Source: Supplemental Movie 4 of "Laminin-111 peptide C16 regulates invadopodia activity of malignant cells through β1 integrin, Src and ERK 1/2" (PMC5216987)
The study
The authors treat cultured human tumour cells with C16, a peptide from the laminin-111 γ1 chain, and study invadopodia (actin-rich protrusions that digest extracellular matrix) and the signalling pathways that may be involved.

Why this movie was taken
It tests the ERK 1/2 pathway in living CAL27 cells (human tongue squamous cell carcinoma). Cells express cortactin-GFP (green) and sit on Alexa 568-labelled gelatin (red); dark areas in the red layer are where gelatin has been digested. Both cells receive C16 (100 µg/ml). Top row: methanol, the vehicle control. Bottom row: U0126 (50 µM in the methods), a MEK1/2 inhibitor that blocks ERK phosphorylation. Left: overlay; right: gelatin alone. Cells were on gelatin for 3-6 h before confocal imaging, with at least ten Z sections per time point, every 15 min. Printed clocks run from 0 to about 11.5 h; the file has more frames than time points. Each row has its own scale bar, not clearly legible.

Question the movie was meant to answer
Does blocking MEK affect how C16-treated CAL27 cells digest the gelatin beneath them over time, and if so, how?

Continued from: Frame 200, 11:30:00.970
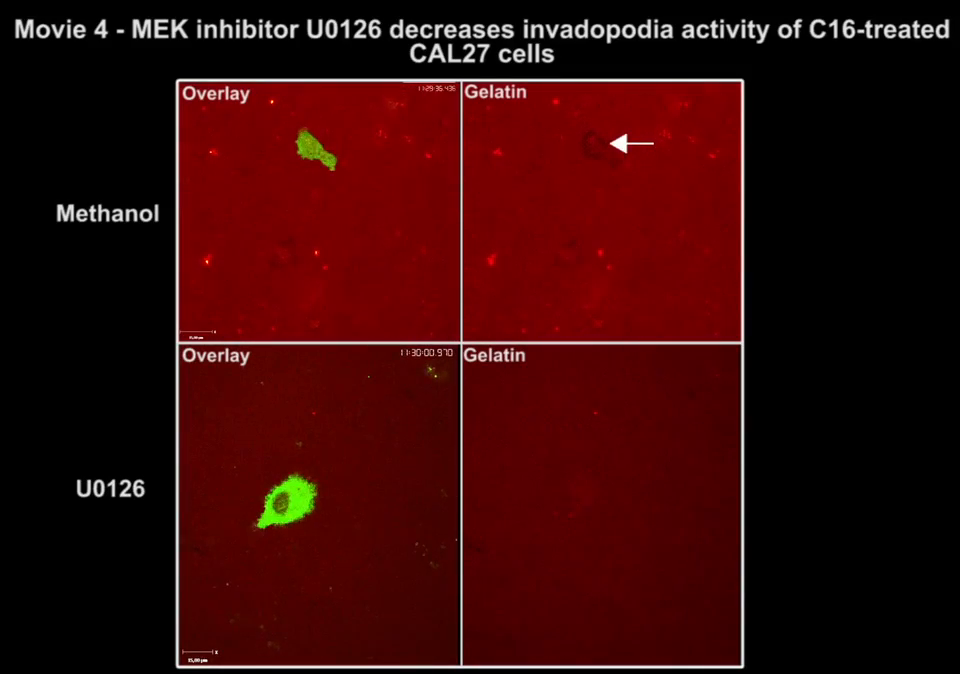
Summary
Cortactin helps Arp2/3 build branched actin for both edge protrusions and invadopodia. In other tumour cells, invadopodia also receive proteases such as MT1-MMP. C16 may feed this system partly through MEK-ERK. Here, both C16-treated cells remodelled every 15-30 minutes. The vehicle cell stayed in place: it stretched between two arms by 02:00, reopened its upper pole by 04:15, then kept a tapered body and tail while its footprint fell to less than half its 02:30 maximum. The gelatin beneath it was dark from the start. The dark area nearly doubled between 00:15 and 05:30, then shrank back as the cell did, and the ground it left became bright again. The U0126 cell withdrew its corners and shrank by about a third by 03:45. From about 04:30 it spread again, moving its centre by roughly a third of a diameter over the whole movie, mostly before 06:30. It then redistributed its edge, and after 09:30 repeatedly filled and emptied one corner. The gelatin beneath it never showed a clear dark hole, but small bright spots appeared from 06:00 and formed a row by 10:45.

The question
The movie answers only weakly. Dark gelatin lies under the vehicle cell throughout, up to about 13% below its surroundings on average, while the U0126 cell shows no loss at any time despite active cortactin-rich protrusion. A similar average loss would probably have shown against its 5-8% brightening, though smaller losses could be hidden. This agrees with the movie's printed title, that U0126 decreases invadopodia activity, and would fit MEK supporting digestion more than protrusion. However, the difference is already present at time zero, there is one cell per condition, and the vehicle cell's dark area grew only until 05:30 and then reversed. True digestion should accumulate. Individual invadopodia, ERK phosphorylation and a cell without C16 are not shown.

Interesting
1. Ground that was dark under the vehicle cell at 05:30 and later uncovered had fully recovered by 11:30. In the study's other C16 movies, most vacated dark gelatin stayed dark. Cells may reversibly shade, press or pull the matrix, which could pass for digestion. Shading is not automatic, since a CAL27 cell given the control peptide in another movie lies over gelatin that is not dark. I am confident the recovered part is not proteolysis; the patch still under the cell is unresolved. Removing cells and re-imaging the gelatin, with and without a metalloprotease inhibitor, would separate these.

2. The U0126 cell reused one corner from 09:30 to 11:30, as strand, triangle, arm, taper and stub. A lasting adhesion may guide repeated protrusion when MEK is blocked. I am moderately sure of the reuse, less of the adhesion. Paxillin imaging by TIRF, in many cells with and without U0126, would test it.

3. The U0126 cell carried discrete bright gelatin-channel spots in its cytoplasm, present at every time point from 07:00, and their row extended toward the reused corner. The cell may internalise labelled matrix without clearing a visible hole, so some matrix processing could continue with MEK inhibited. The diffuse glow around them follows cortactin-GFP and may be bleed-through, but the spots do not. An HT1080 cell given U0126 in another movie shows similar bright spots. Confidence in the spots is high, in uptake moderate. Unlabelled gelatin controls and a lysosome marker would test this.

